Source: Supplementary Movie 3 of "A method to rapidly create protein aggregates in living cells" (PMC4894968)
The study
The authors engineered a fluorescent protein whose folding state is controlled by a small cell-permeable ligand, Shield-1 (S1), as a tool for studying how cells handle misfolded protein. It consists of a short nuclear export signal sequence, an FKBP12-derived destabilizing domain (L106P) that S1 binds and stabilizes, and superfolder GFP.

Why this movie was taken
It covers the early period around S1 withdrawal at short intervals. Human HEK293 cells stably expressing the fusion, sorted for high expression, were grown with S1; S1 is withdrawn by adding purified FKBP(F36V) protein to the medium to take up the ligand. Single panel, live epifluorescence time-lapse at 37 °C; grey levels show GFP (brighter means more signal). The printed clock runs from -21 to 53 min over 75 frames, about 1 min apart; 0 min is presumably the withdrawal. No scale bar is visible in the frames supplied.

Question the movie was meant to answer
Does the GFP signal in the cells change when the ligand is withdrawn, and if so how and how soon?

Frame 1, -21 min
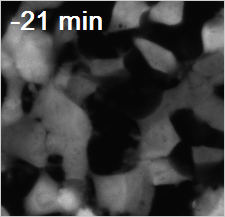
These HEK293 cells carry a protein whose folding depends on a small molecule. Shield-1 (S1) enters the cell, binds the L106P FKBP domain and holds it folded. From other work, the unliganded domain is unstable, and cells recognise such domains as misfolded and usually send them to the proteasome. Superfolder GFP is a very robust folder, so it should stay fluorescent when its neighbour unfolds and report where the protein is and how much remains. At 0 min, purified FKBP(F36V) should act as a sink in the medium: too large to cross the membrane readily, it binds free S1 and draws the ligand out of the cells. The experiment then asks whether the newly destabilized pool is degraded, which would dim the cells, or clusters, which would redistribute the signal, or both.

At -21 min, with S1 present, the fusion behaves as a soluble protein, spread smoothly through each cell with no bright foci. The small dark spots are probably vesicles or other organelles that exclude it. Nuclei are not clearly darker despite the export signal, perhaps because out-of-focus cytoplasm contributes light in epifluorescence. Neighbouring cells differ in brightness, probably through expression level and cell thickness, and the dark areas could be gaps or cells with little reporter.

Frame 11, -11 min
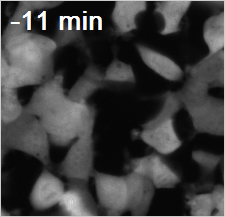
With S1 still present, the fusion stays soluble. Ten minutes of baseline bring no foci inside the cells and no general loss of signal, so neither clustering nor dimming arises from imaging alone over this time.

What changes is the cells themselves, which are alive and motile. HEK293 cells attach loosely to the substrate and each other, and actomyosin contraction and membrane protrusion probably drive their reshaping. A cleft opens within the large cell mass on the left, and a polygonal cell on the right draws away from the neighbour below it, its lower edge becoming rounded. That cell also looks somewhat brighter, plausibly because it has become thicker and sends more light through the same area, so one cell's brightness is a poor measure of reporter amount. The small knobs at some margins are probably ruffles or blebs filled with soluble reporter; their position at the cell edge separates them from protein clusters in the cytoplasm.

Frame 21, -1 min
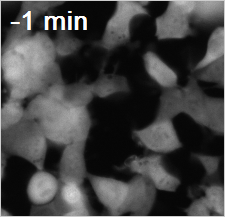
The fusion is still soluble one minute before withdrawal, as expected while S1 holds its destabilizing domain folded. No bright foci have appeared within the cells and there is no general dimming, so the baseline now covers 20 minutes.

The cells keep remodelling their adhesions. Near the centre, a triangular cell is joined to the cell above by a thin strand until about -8 min; by -6 min the strand is gone and its peak has flattened, as if tension had been released. Fine processes span that gap again at -1 min. The neighbouring spindle cell pulls in its pointed tip, mostly after -6 min, becoming shorter and brighter, probably because it thickens. Another cell curls out thin ruffles filled with reporter.

At the lower left, one cell becomes almost spherical. The dark bar inside it could be a metaphase plate excluding the reporter, making this mitotic rounding, but without a DNA marker simple detachment remains possible.

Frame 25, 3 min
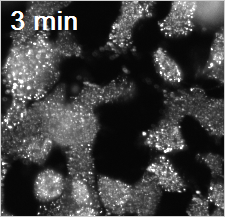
The fusion is leaving solution and clustering within about a minute of withdrawal. As FKBP(F36V) draws S1 out of the cells, the destabilizing domain probably unfolds and exposes sticky surfaces that let the molecules assemble. The cells are still smooth at 0 min; fine foci dot several of them at 1 min, and by 2 to 3 min the foci are brighter and often larger. Over those 3 min the cytoplasm between foci dims by about a third in the polygonal right-hand cell while its total signal barely changes, so pre-existing protein is being gathered up. Superfolder GFP still shines inside the foci, so it evidently stays folded.

Onset is uneven: several bright cells lead at 1 min, and dimmer ones follow about a minute later with fine foci, which could reflect concentration. The thick central mass lags despite its brightness, perhaps because S1 leaves it more slowly or out-of-focus haze hides its foci.

The thin margins change too. Ruffles and fine processes fade by 2 to 3 min, leaving strings of small, dim spheres and rings, and a larger smooth sphere appears near the central mass. The beads could be foci in processes lying outside the focal plane, or blebs and fragments of the processes.

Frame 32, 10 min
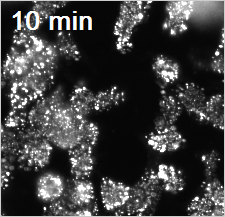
The clusters are coarsening as more fusion protein leaves solution. Between 3 and 10 min, fine foci give way to fewer, larger, brighter ones, and the cytoplasm between them darkens. In the large upper-left cells, foci gather into clumps by 8 to 10 min, probably through further recruitment plus sticking or merging, though cell shrinkage also crowds them together. Foci ring a dark oval in one of these cells, probably the nucleus, which suggests assembly in the cytoplasm. The thick central mass has now formed distinct foci too, so its lag was a delay or haze, not resistance. Dimmer cells at the right still hold mostly finer foci. Electron tomography of a related reporter found amorphous assemblies about 500 nm across 10 min after washout (PMC11648907).

The bright foci persist, so rapid clearance is not evident; saturation prevents judging total reporter.

The cells also seem to contract: the area lit by reporter shrinks steadily from 2 min until about 8 min, the spindle cell rounds up and gaps widen. Part of this is probably real retraction, and part may be thin margins going dark as soluble reporter leaves them. Aggregation stress could contribute, but adding the protein solution or ordinary loss of adhesion could too. Small dim rings dot the margins of right-hand cells throughout.

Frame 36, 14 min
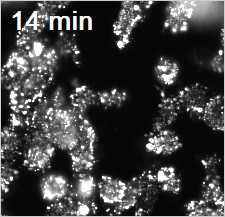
The cells are now mainly consolidating protein that has already clustered, and more slowly than the foci first appeared. In the upper-left mass, a loose clump of foci becomes one compact bright body, mostly by 12 min. At the lower tip of the upper-central cell, separate foci gather into a single body by 13 to 14 min. Foci are probably sticking together or merging as they meet. Several joined clusters look irregular rather than rounding up as droplets would, hinting at solid-like contacts, though motion and crowding can give the same look.

In other work, dynein carries aggregates along microtubules to a central aggresome. That is not a general pattern here: some bodies sit at cell margins, and many small foci remain dispersed. The cell beside the round one does condense into a bright core, but it also contracts, so thickness could account for much of that.

Dimmer cells on the right keep mostly fine foci, and widespread clearance is still not evident. The round cell has not divided, leaving mitosis unproven.

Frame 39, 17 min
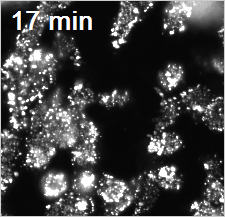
The cells are still consolidating protein that has already clustered, with no sign of a new wave of assembly. In the thick central mass, foci become larger and brighter by 16 to 17 min, while the haze around them stays about as bright as at 14 min. The glow inside the round cell also holds steady between its peripheral clusters. Growth of the foci without a falling haze points to clusters meeting more than to further loss of dispersed protein, although out-of-focus light makes up much of that haze and a small focus shift could sharpen foci.

Contact between clusters does not always mean fusion. The body I described as single at the lower tip of the upper-central cell is seen as two adjacent lumps by 17 min, so it was probably a pair in contact or overlapping in depth. That weakens my case for merging there, and lumps that stay distinct would suit solid-like aggregates better than readily coalescing droplets.

The cells keep shifting: the formerly triangular cell near the centre separates from its left neighbour. Bright clusters persist everywhere, so clearance is still not evident.

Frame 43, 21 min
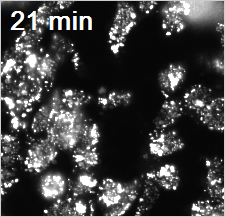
The cells are still packing clustered protein into fewer, larger bodies, while no new wave of foci appears. In the rounded spindle cell on the right, two bright clumps draw together, reading as one central body by 20 to 21 min. In the spherical cell, the ring of signal resolves into larger, separate bodies. Because these bodies remain lumpy, aggregates sticking together seems likelier than droplets fusing, although overlap in depth could mimic joining.

The condensed core in the cell beside the spherical one broadens from about 19 min, and foci reappear around it. That supports my view that thickness made much of that core, so it was not a settled aggregome-like deposit.

The cells keep pulling apart: a cleft opens within the thick central mass. A smooth sphere stands clear of the formerly triangular central cell at 20 to 21 min, after lying against its left neighbour, and small dim rings remain beside right-hand cells. Such spheres have been present since the first minutes after withdrawal. The large smooth one is probably a bleb or vesicle holding dilute, unclustered reporter; the small rings could instead be foci lying out of focus. Bright clusters persist, so clearance remains unproven.

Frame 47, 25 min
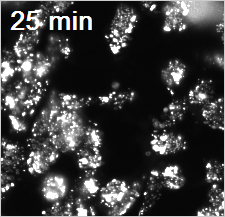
The cells are still compacting clustered protein into denser bodies, with no new wave of foci. In the upper-left mass, the large lobed body shortens into a nearly round one by 24 to 25 min, and foci and haze in the cell beside it draw into a bright clump. The rounding tempers my solid-like reading, since a soft, liquid-like body would do this. Tighter packing, or rotation of a lumpy body whose lobes are hidden by saturation, could look the same, and many neighbouring clusters remain irregular.

Contraction also carries clusters along: a line of foci near the top of this mass, probably in a thin process, pulls back into a compact group by 25 min, so some gathering reflects cell shape rather than assembly. The gap between the left and central masses widens.

The smooth spheres persist and are more numerous beside a right-hand cell. The one near the formerly triangular central cell jitters back and forth, suggesting a loosely tethered bleb or detached vesicle. Clearance is still not evident.

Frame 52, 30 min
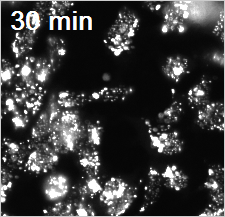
The cells are still consolidating clustered protein, and more of the resulting bodies are round. At one end of the formerly triangular central cell, adjoining lumps become one compact, nearly round body by 29 to 30 min, while that cell stretches thinner. In the top-right cell, foci at the lower margin resolve into two round bodies, and loose clumps in the upper-left mass tighten. Rounding in several cells makes a soft, partly liquid-like state more plausible than I first allowed. The evidence is mixed, because joined clusters in a right-hand cell keep their lobes, and saturation could hide fine structure. Among the dimmer cells on the right, one now carries a large bright body, while others still hold mostly fine foci, so low brightness does not prevent large clusters.

The smooth sphere near the formerly triangular cell moves farther away, mostly by 28 min, then shifts sideways. A detached vesicle is now likelier than a bleb, though a long, dim tether could be missed. Below the rounded spindle cell, a string of foci becomes an isolated spot, probably left in a thinning process. Bright bodies persist, so wholesale clearance is still not evident.

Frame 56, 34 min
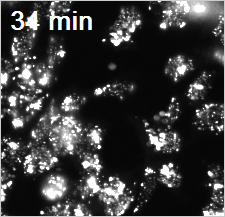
The cells are still reorganising protein that has already clustered, and clusters gather in some places while spreading out in others. In the upper-left mass, scattered foci draw into one lumpy, elongated cluster, mostly by 32 to 33 min, and it stays irregular. In the thick central mass, the bright column instead separates into smaller foci and one compact body. Clusters there were probably stacked by cell shape or overlapping in depth, not fused.

The rounded body in the formerly triangular central cell looks lumpy again by 34 min, so my case for a liquid-like state there is weaker.

Contraction keeps moving clusters. That cell's left neighbour pulls in its extension, and the upper-central cell retracts its lower end, leaving one focus behind, perhaps in a thin retraction fibre. The isolated spot below the rounded spindle cell descends after 32 min to join the lower cell as that cell extends upward, supporting a thin process between them. Smooth spheres persist near that lower cell. Bright clusters show no widespread clearance.

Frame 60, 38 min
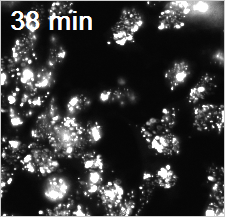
The cells are still packing clustered protein into fewer bodies, with no new wave of foci. In the left neighbour of the formerly triangular central cell, adjoining lumps become one smooth, elongated body by 35 min and stay that way through 38 min, while a smaller body below remains separate. At the formerly triangular cell's left end, lumps gather into one compact body, mostly by 37 to 38 min. Near the cells beside the spherical one, an elongated cluster instead resolves into a round body and a separate clump. Contact therefore sometimes lasts and sometimes does not, consistent with sticky aggregates of mixed softness, though depth overlap and saturation limit this.

The rest of the formerly triangular cell becomes faint and blurred by 38 min, probably because it lifts out of focus; I would not read this as degradation. The smooth sphere nearby moves back toward that cell, so its earlier outward drift is weaker evidence for detachment than I suggested. Elsewhere, bright clusters persist, without widespread clearance.

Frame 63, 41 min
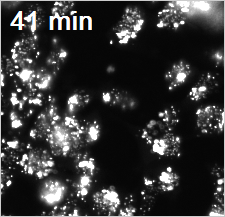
The cells are still packing existing clusters together, and no new wave of foci appears. In the cells beside the spherical one, adjoining clumps join into a curved bar by 40 to 41 min. The bar keeps its irregular outline, as sticky, solid-like aggregates would. The round body below and its neighbouring clump travel together without merging. In the spherical cell, bright clusters crowd toward one side while the opposite side blurs; the cell probably rolled or tilted, so this need not be directed transport to an aggresome.

Cell contraction continues: the cell at the lower centre draws in and separates from its neighbour.

The smooth sphere moves steadily away from the formerly triangular central cell, making a detached vesicle likelier again. Pale spheres beside the right-hand cell look ring-like and more distinct; they could be blebs or vesicles, though foci out of focus would also form rings. Foci remain visible in the faint formerly triangular cell, and bright clusters persist elsewhere, so widespread clearance is still not evident.

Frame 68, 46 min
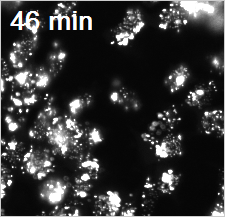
The cells are still gathering existing aggregates, while contraction pulls some groups apart; no new wave of foci appears. In the left neighbour of the formerly triangular central cell, the smaller body that stayed separate closes on the larger one, and by 45 to 46 min they form one lobed clump. The retained lobes suggest sticking rather than full fusion. Beside the spherical cell the opposite happens: the round body and its companion clump move apart from 43 min, with fine foci left between them. They had probably been held close by cell shape and not bound together.

The smooth sphere reverses and approaches the formerly triangular cell from 43 min, shifting sideways as that cell does. I was too quick to favour detachment: a tethered bleb remains equally possible. It also blurs, so its fading is probably loss of focus. Pale, ring-like spheres lie clearly beside the spherical cell and central mass, as fainter ones have since soon after withdrawal, consistent with blebs, vesicles or defocused foci. Bright aggregates persist, without widespread clearance.

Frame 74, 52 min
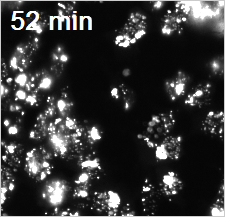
The cells are still compacting protein that clustered soon after withdrawal, with no new wave of foci. In the upper-left mass, two irregular clumps tighten into nearly round bodies, one by 50 min and the other mostly by 52 min, while lobed clumps persist nearby. That fits aggregates of mixed softness, though saturation hides their interiors.

Cell contraction still repositions the clusters. The left neighbour of the formerly triangular central cell pulls in its extension from about 50 min and shifts against the central mass, carrying its lobed clump along as it becomes more compact. Retraction followed by renewed contact is a likely explanation, with actomyosin probably driving it.

The smooth sphere sharpens again, supporting loss of focus as the cause of its earlier fading, then moves away by 52 min; whether it is tethered remains unresolved.

Bright aggregates persist almost an hour after withdrawal. In other work, HEK293T cells with a related reporter kept near-control fluorescence 4 h after ligand washout and lost much of it by 24 h (PMC11648907), so persistence here is expected. The clear response is therefore rapid clustering followed by consolidation; slower or partial degradation cannot be excluded from these saturated images.

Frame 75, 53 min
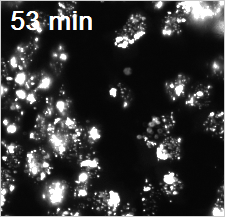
The cells hold their aggregated state over this last minute: the fusion stays clustered, with no new wave of foci and no widespread clearance. Compact bodies in the upper-left mass keep their positions apart from slight shifts. One looks a little more oval and its neighbour remains teardrop-shaped, but these changes are too small to count as flow or fusion. Small foci in the thick central mass rearrange more visibly, probably from their own motion plus cell movement and slight focus changes.

Across the movie, the answer is that withdrawing S1 redistributes the GFP signal quickly: foci appear within about a minute, coarsen for roughly twenty, then consolidate more slowly. The likely cause is unfolding of the destabilizing domain while superfolder GFP stays fluorescent. What these frames leave open is whether the aggregates are solid or soft, whether slower or partial degradation occurs, and whether aggregation itself causes the contraction and the dim spheres, both of which begin within the first few minutes.

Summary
Shield-1 (S1) keeps the FKBP-derived domain of this fusion folded, so with S1 present (-21 to -1 min) the protein stays dispersed in the HEK293 cells, without foci. FKBP(F36V) in the medium should take up S1 and draw it out of the cells. The destabilizing domain then probably unfolds and exposes sticky surfaces, while superfolder GFP evidently stays fluorescent. The cells are still smooth at 0 min; fine foci appear at 1 min and brighten by 2 to 3 min as the cytoplasm between them darkens, so existing protein is being gathered up. Foci coarsen quickly until about 20 min, then consolidate more slowly; between 10 and 53 min the number of bright bodies roughly halves. Many cells end with one or a few large bodies beside residual small foci. Some clusters round up, some keep their lobes and some separate again, so their material state is unresolved here; electron tomography of a related reporter found amorphous aggregates (PMC11648907). The area lit by reporter shrinks from 2 to 8 min and again after about 20 min, as cells pull apart and thin margins probably lose soluble reporter. Cell movement carries clusters passively.

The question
The movie clearly shows that the GFP signal changes, and how: it redistributes from a dispersed pool into bright foci. The frames at 0, 1 and 2 to 3 min show the onset, within about a minute if 0 min is the withdrawal; 10 and 21 min show coarsening, and 38 and 53 min show consolidation. The smooth 20-minute baseline argues against imaging alone as the cause. The movie answers only partly whether reporter is lost: bright aggregates persist at 53 min, so wholesale clearance did not occur, but saturation, focus and cell contraction prevent measuring total reporter. No mock addition is shown here. The companion movies support S1 loss as the cause: cells kept in S1 stay smooth for hours, and after S1 is given back at 1 h dispersed signal returns while large bodies remain.

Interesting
Several brighter cells form foci first, with dimmer ones about a minute behind. This could mean assembly needs a threshold concentration. My confidence is low to moderate, because thickness affects brightness, the bright central mass lagged, and one dim cell later formed a large body. Confocal imaging of a graded expression series, relating onset to concentration, would test it.

Large bodies come to dominate some cells, often off-centre, while small foci persist. This could be random sticking, active transport or passive crowding; my confidence in any one is low. Nocodazole or dynein inhibition, with microtubule and centrosome markers, would test transport; FRAP would test whether the bodies are soft.

Ruffles and fine processes fade within 2 to 3 min of withdrawal, and dim spheres and rings appear at cell margins at the same time, persisting to the end. Similar rings appear within 0.1 h in companion withdrawal movies, but not in the one with S1 kept, whose cells keep their ruffles. They could be blebs or vesicles holding dilute reporter, or foci in thin processes out of focus. I am fairly sure they exist, but unsure of their identity or cause. A membrane dye, focal stacks, a viability marker and FKBP(F36V) added to cells without the fusion would help.

